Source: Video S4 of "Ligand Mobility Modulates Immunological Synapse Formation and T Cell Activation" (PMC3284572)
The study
The authors place T cells on glass-supported lipid bilayers made from different ratios of two lipids (DMPC and DPPC), so that the attached stimulatory antibody can diffuse to different degrees, and test how ligand mobility affects T cell signalling.

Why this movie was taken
It is the fluid-membrane, high ligand mobility condition for SLP76; a companion movie shows the low mobility membrane. The cell is a J14 cell (a SLP76-deficient Jurkat human T cell line) stably expressing SLP76-GFP, interacting with a bilayer carrying the anti-CD3 antibody OKT3, at 37°C. The single grey channel is SLP76-GFP, an adaptor protein that is recruited to signalling microclusters after T cell receptor engagement. Imaging is by TIRF, so only the region close to the contact surface is seen. Single panel, 90 frames; stated length 90 s, so about 1 s per frame (the methods give acquisition every 0.1 s). No clock or scale bar is visible; time since cell contact is not given.

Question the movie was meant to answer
How do SLP76-GFP microclusters behave over time, and where in the contact, when the stimulatory ligand is highly mobile?

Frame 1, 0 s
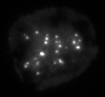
This Jurkat T cell is already signalling through its receptor: it has spread on the bilayer and gathered SLP76 into roughly two dozen microclusters. OKT3 binds the CD3 chains of the receptor complex. In T cells generally, Lck then phosphorylates CD3 and ZAP-70 docks there and phosphorylates LAT, after which Gads carries SLP76 to LAT. SLP76 in turn brings in Vav, Nck and Itk, linking the receptor to actin remodelling and PLCγ1-driven calcium entry. Actin flowing inward from the cell edge, and later myosin and microtubule motors, can drag clusters toward the centre. Here OKT3 can diffuse in the membrane, so bound receptors are free to move; the test is whether SLP76 clusters travel, fuse, persist or dissolve under that freedom.

At this moment the clusters occupy the inner part of the contact, while the broad outer rim holds only diffuse SLP76 and is probably a thin lamella. Dark gaps inside the rim are probably membrane lifted out of the TIRF field. The clusters have not collected into one central mass. They vary in brightness, and several lie in touching pairs, which could be fusing, splitting or merely neighbours. The dispersed pattern suggests an early or intermediate stage, but contact time is unknown.

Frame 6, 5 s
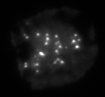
The SLP76 microclusters are mobile and change shape on a scale of seconds, but they are not yet gathering into one centre. Most persist and shift only slightly. The clearest moves are inward, by an upper-left cluster and the lowest one, each covering about 2–3% of the cell's width. This direction fits receptors on mobile OKT3 being carried by actin flow, although random motion or membrane shifts could contribute over 5 s.

Near the lower middle, one elongated cluster stretches and resolves into two, so that touching pair was separating rather than fusing. The brightest cluster also lengthens without dividing, perhaps pulled unevenly or made of several subunits.

A faint cluster appears near the upper-left edge from about 3 s, suggesting fresh receptor signalling there or membrane settling into the TIRF field. Meanwhile the rim loses signal on the left and upper right and extends at the lower left, so the lamella is probably lifting or retracting in places while spreading in another.

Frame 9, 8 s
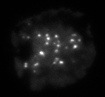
The T cell is carrying several peripheral SLP76 microclusters inward, though not all of them. On the right flank, three of the four clusters shift toward the centre by about 2% of the cell's width while their neighbour nearest the edge barely moves, and two clusters on the upper left also step inward. Such uneven motion suggests that clusters couple differently to inward actin flow, rather than the whole contact sliding. The lowest cluster weakens the case for uniform transport: it now moves sideways toward the left edge and fades, so its earlier inward shift was not sustained.

Clusters are also being remodelled. The uppermost right-flank cluster stretches and begins to resolve into two, and a faint central pair moves apart. The outer-left pair dims, through SLP76 loss or membrane lifting; nearby rim changes make lifting plausible. The lamella pulls back or lifts along the right while spreading at the lower left. No central mass has formed.

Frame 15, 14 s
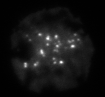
SLP76 microclusters are now being remodelled faster than they are being gathered: the cell pulls some inward, but splitting and loss outpace fusion. On the right flank, the brightest cluster keeps drifting inward by about 3% of the cell's width. Its neighbour gains a faint satellite on its inner side from about 10 s, then becomes two dimmer clusters, as if actin flow drew part of it ahead. A small central cluster also divides and dims, and the brightest cluster, previously only elongated, now has a nearly separate tail. Conversely, two upper clusters merge by about 12 s, though they may simply overlap below the resolution limit.

The faint cluster born near the upper-left edge runs inward about 9% of the cell's width in the 12 s since it appeared, faster than the right-flank cluster, then fades out by 14 s. Such steady travel makes a real signalling cluster caught by actin flow likelier than membrane merely settling into view. The lowest cluster vanishes by 10 s. In other T cell work, SLP76 leaves clusters by rapid dissociation and by endocytosis (PMC7870797); membrane lifting could also explain these losses. The outer-left pair dims, then reappears farther inward, favouring temporary lifting there. No central mass forms.

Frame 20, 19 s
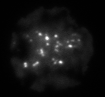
The T cell keeps pulling some SLP76 microclusters inward while others stay put, which again argues against the whole contact sliding. On the right flank, the brightest cluster moves about 3% of the cell's width toward the centre, trailing faint SLP76 on its outer side, and the inner member of the recently split pair also steps inward. The outermost one holds still, and the uppermost smears and dims. The trail suggests actin flow gripping one cluster unevenly, though SLP76 shed behind it would look similar.

The upper pair compacts into one brighter cluster by 17 s, strengthening the case for fusion, although a faint fragment resolves beside it by 18–19 s. The lower-left pair stretches into a rod as signal shifts to its inner end, while its outer neighbour stays fixed. The long left-centre cluster dims and breaks up.

A weak spot appears in the left rim by 18–19 s, possibly a new signalling site. The lamella spreads at the upper right and withdraws or lifts at the lower right. No central mass forms.

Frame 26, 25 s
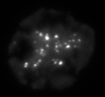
The T cell is pulling its SLP76 microclusters apart as it moves them inward. The clearest case is the lower-left rod, which divides by 21 s. Its inner half advances about 3% of the cell's width toward the centre, while the outer half lags, joined to it by a faint beaded strand. Uneven pull from actin flow on a loosely held assembly would probably do this.

On the right flank, the brightest cluster and its inner neighbour each move inward about 3%, while the outermost stays still. The bright cluster's trail is now a separate, stationary spot, favouring material left behind, or an overlapped neighbour, over simple stretching. A faint left-flank cluster travels farthest, about 5%, dimming as it goes; this suggests SLP76 loss during transport, though lifting could contribute. The left-centre cluster breaks into dim fragments.

The left-rim spot persists, making a real signalling site likelier. The lamella spreads at the left and upper right and retracts or lifts at the lower right. No central mass forms.

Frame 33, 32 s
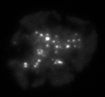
The T cell keeps splitting SLP76 microclusters as it pulls on them. In the clearest case, the bright upper-central cluster stretches from 26 s and divides by 30 s. One part travels about 6% of the cell's width toward the centre, while a remnant stays at the original site and is much dimmer. Actin flow probably drew off part of a partly anchored assembly.

The upper pair's apparent fusion proves incomplete: by 30 s a separate spot stands again where its outer member was, beside the bright partner, so the two had joined only in part or had merely overlapped. Transport is patchy: the right-flank bright cluster, inward-moving until now, stalls. The lower-left chain also advances little, but its outer bead divides by 31 s, leaving three beads in a row. The bright lower-central cluster stretches into a rod at 31–32 s, perhaps about to split.

The left-centre fragments draw into a small ring-like group, so their earlier breakup was not simple dispersal. The faint left-flank cluster fades out. The left-rim spot persists without moving inward as the lamella withdraws or lifts around it, while the right edge spreads. No central mass forms.

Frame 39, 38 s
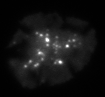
The T cell is again pulling SLP76 microclusters apart toward the centre, and some of the material that arrives there is dimming. In the lower-left outer pair, stationary until now, the inner member breaks away at 35–36 s and travels about 6% of the cell's width inward, while its partner stays put. The innermost bead of the neighbouring chain also pulls free, stretching and dimming as it goes. This sudden release suggests actin flow overcoming a local anchor.

Near the centre, one cluster closes on its neighbour by 34–35 s, but instead of forming a bright product the two become a loose group of dim spots. SLP76 is probably dissociating or being internalised there; fragmentation or membrane lifting could also contribute.

Arrival is not always followed by loss: the left-centre ring collapses into a compact, brighter cluster with a tail. The lower-central rod rounds up and does not split, contrary to my earlier guess. The lamella fills in slightly at the left and lower left, but its edge draws back or lifts along the right and bottom. No central mass forms.

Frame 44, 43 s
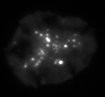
The T cell keeps drawing SLP76 microclusters inward, and those nearest the middle are losing their compact form. The left-centre cluster that had just condensed spreads into dim streaks by 40–41 s and into several fragments by 43 s, so its compaction was brief and did not mark a stable endpoint. The group's total SLP76 signal changes by only about a tenth, however, so this assembly is being spread out or torn apart more than emptied. The neighbouring central group stays dim and becomes more diffuse; SLP76 loss is better supported there, although membrane lifting could add to the dimming.

Farther out, the freed lower-left cluster advances another 3–4% of the cell's width while its partner still holds, and the paired beads beside it stretch inward into a dimmer rod. The right-flank bright cluster moves about 2% inward, so its stall was temporary. The brightest upper cluster lengthens without dividing, and the bright lower-central one stays put, so the clusters differ in stability. The lamella spreads at the left and fills in at the upper right, while it lifts at the top and draws back at the lower left.

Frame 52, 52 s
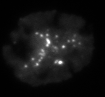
The T cell's inward transport slows on the left, while clusters near the middle keep changing form. The freed lower-left SLP76 cluster stops beside its still-fixed outer partner, so its release gave only a short run; it has probably lost its grip on the actin flow or met another anchor. The dim rod beside it resolves again into separate beads by 44 s, with the outermost brightening, so the rod was a passing distortion rather than the start of dissolution.

The brightest upper cluster extends toward its inner neighbour until they touch at 51–52 s; this may begin a fusion, but both parts remain distinguishable. The left-centre group tightens around 47–48 s, then opens into streaks again without losing total signal, so it is a loosely held assembly being rearranged. The central group, in contrast, keeps fading overall, which fits SLP76 loss near the centre.

The right-flank bright cluster creeps about 2% of the cell's width inward, while the clusters outside it barely move. The lamella spreads on the left and retracts or lifts on the right. No central mass forms.

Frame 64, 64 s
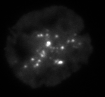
The T cell is now joining SLP76 microclusters more than splitting them. The contact between the brightest upper cluster and its inner neighbour goes to completion: the outer end draws in from 56 s, the gap between them is lost by 58–60 s, and one compact, bright body remains by 64 s. This makes fusion much likelier than chance overlap. The innermost bead of the lower-left chain also runs inward and joins the left-centre group by 56–58 s. On the upper left, the outer cluster closes about 3% of the cell's width on its stationary neighbour until they touch. Actin flow probably drives these meetings by pushing moving clusters into stalled ones, helped by mobile OKT3.

Fusion is local, however. The central group breaks into a row of faint spots, consistent with SLP76 loss, and the left-rim spot fades without entering. A faint spot slides along the upper-left edge, then disappears by 64 s. The lamella spreads at the top and withdraws or lifts at the lower right. No central mass forms.

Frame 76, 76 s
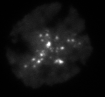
The T cell keeps its large SLP76 assemblies together while pulling smaller ones apart. The compact body formed by the earlier upper fusion stays bright, supporting a real merger. In contrast, the upper-left pair looks like one spot at 68 s, then separates from 70 s; one member travels inward and dims, leaving a gap of about 6% of the cell's width. That encounter was therefore brief joining or one cluster passing another below the resolution limit.

In the lower-left chain, two beads run about 4% inward while a faint outer satellite stays behind, probably because actin flow grips them unequally. The left-centre group condenses again into one bright spot with faint fragments, while the lower-central pair becomes bridged from 68 s without rounding up. The right-flank bright cluster stalls.

The lamella extends at the top left, but a deep cleft opens beside it from 70 s and the left rim is notched, so membrane is lifting or retracting. Central clusters persist nearby. No central mass forms.

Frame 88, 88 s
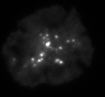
The T cell is still splitting and moving small SLP76 microclusters, and it has still not collected them into one central mass. The upper-left outer cluster lengthens at 78 s and divides by 82 s. Its inner part advances about 4% of the cell's width toward the stable bright body, while the outer remnant stays and dims, again fitting actin flow drawing off part of an anchored assembly. Another small cluster approaches that body but fades beside it, so fusion is not clear.

The long-fixed outermost lower-left cluster loses most of its signal in place between 80 and 82 s. The lamella around it dims by only about a fifth and has recovered by 88 s, while the cluster has not, which favours SLP76 dissociation over lifting; loss therefore need not require travel to the centre.

The bright lower-central cluster also weakens by about a quarter while its fainter neighbour gains; the bridge thins, leaving two bodies of similar brightness rather than a fusion. Their combined signal falls by about a fifth, so some SLP76 is probably shifted between them and some lost. The right-flank bright cluster resumes inward movement, about 2%, but dims.

The left lamella re-spreads from 78–80 s, and a faint spot appears there by 86 s, possibly a new signalling site.

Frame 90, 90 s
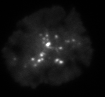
The T cell ends the movie with its SLP76 still spread among many separate, changing microclusters. Little moves in these last 2 s. The inner member of the outer right-flank pair stretches toward the centre and dims into two faint parts, while its outer partner holds, again fitting uneven pull by actin flow. The new left-rim spot persists, making a real signalling site somewhat likelier, but it does not clearly move. The bright fused body stays compact; beside it, the faint central material remains as streaks, probably SLP76 being lost or torn from weakened assemblies.

Over 90 s, then, mobile OKT3 goes with SLP76 clusters that move inward in starts and stops, split often, fuse occasionally and sometimes fade, near the centre or in place. Large assemblies can persist, but no central mass forms. Whether ligand mobility causes this behaviour needs the low mobility movie.

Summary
OKT3 engages the T cell receptor complex. In T cells generally, Lck and ZAP-70 signalling to LAT then lets Gads bring in SLP76, which supports calcium entry and actin remodelling. This cell had already spread and formed roughly two dozen SLP76 microclusters at 0 s, so their assembly was largely missed. Over 90 s it moved some inward, probably by actin flow, while others stayed fixed; none of the clusters followed for 15 s or more moved clearly outward. The right-flank bright cluster travelled about 20% of the cell's width in starts and stops and lost about half its signal. A faint cluster born near the upper-left edge ran inward about 9% in 12 s, then faded by 14 s. Moving clusters often left remnants: the upper-central cluster divided at 26–30 s, the lower-left pair separated at 35–36 s and an upper-left cluster divided at 78–82 s. Lasting fusion was rarer: an upper pair that merged at 12–17 s was partly separate again by 30 s, while the best case, at 52–64 s, gave a compact body that lasted to the end. From 34 s the central group faded, whereas the left-centre group was repeatedly spread and condensed without clear net loss. A fixed peripheral cluster faded in place at 80–82 s. The lamella spread and withdrew or lifted by sectors. No central mass formed.

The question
On mobile ligand, SLP76 microclusters are dynamic: many move inward, split, occasionally fuse and sometimes fade, while a few large ones persist. Most occupy the inner contact, with only occasional faint spots at the rim. Inward movement is clearest for the right-flank cluster across 0, 14, 38, 64 and 90 s; fusion shows between 38 and 64 s, and central fading by 38 s. Some clusters near the middle lose SLP76 signal, others only rearrange, and loss also occurs farther out.

The movie answers partly. It shows one cell, already spread, for 90 s, without actin or receptor labels. In other work with Jurkat cells on OKT3 and ICAM-1 bilayers, LAT condensates take about 5 min to reach the centre (PMC6624021), so 90 s may be too short to see a central mass. In the companion low mobility movie, also one cell, SLP76 clusters move inward too, at least as far, and crowd into a few large masses near the middle. These two cells therefore give no sign that high ligand mobility is needed for inward SLP76 movement, but cell differences and unknown contact times prevent a firm comparison. The movie cannot separate dissociation from internalisation.

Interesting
1. The right-flank cluster slows: about 6% of the cell's width in each of the first two intervals (0–14 and 14–38 s), but only about 2% in the last 26 s. It also loses about half its SLP76 signal, while total signal in the contact stays constant, so overall bleaching is unlikely. Actin flow may weaken inward, or the cluster may lose grip; LAT condensates lose Nck, one of their links to actin, as they travel inward (PMC6624021). The slowing and dimming are clear for this cluster; the cause is a guess. Track many clusters with labelled actin, Nck and OKT3.

2. Some clusters barely move for most or all of the movie while neighbours travel: the bright lower-central one and the remnant of the upper-central one stay within about 1–2% of the cell's width. Yet both give up material, so an anchored site can lose or exchange SLP76. Integrin contacts, cytoskeletal attachment or bilayer defects could anchor them. The immobility is clear; the anchor is unknown. Image integrins and local OKT3 diffusion, and perturb actin.

3. The fixed outer lower-left cluster dims gradually from 38 s, then loses most of its remaining SLP76 at 80–82 s. The surrounding lamella dips by about a fifth and recovers by 88 s, but the cluster does not, so signalling complexes may disassemble without reaching the centre. Confidence is moderate, because very local lifting remains possible. Co-image receptor, LAT and a membrane marker: retained receptor and membrane would favour SLP76 release.

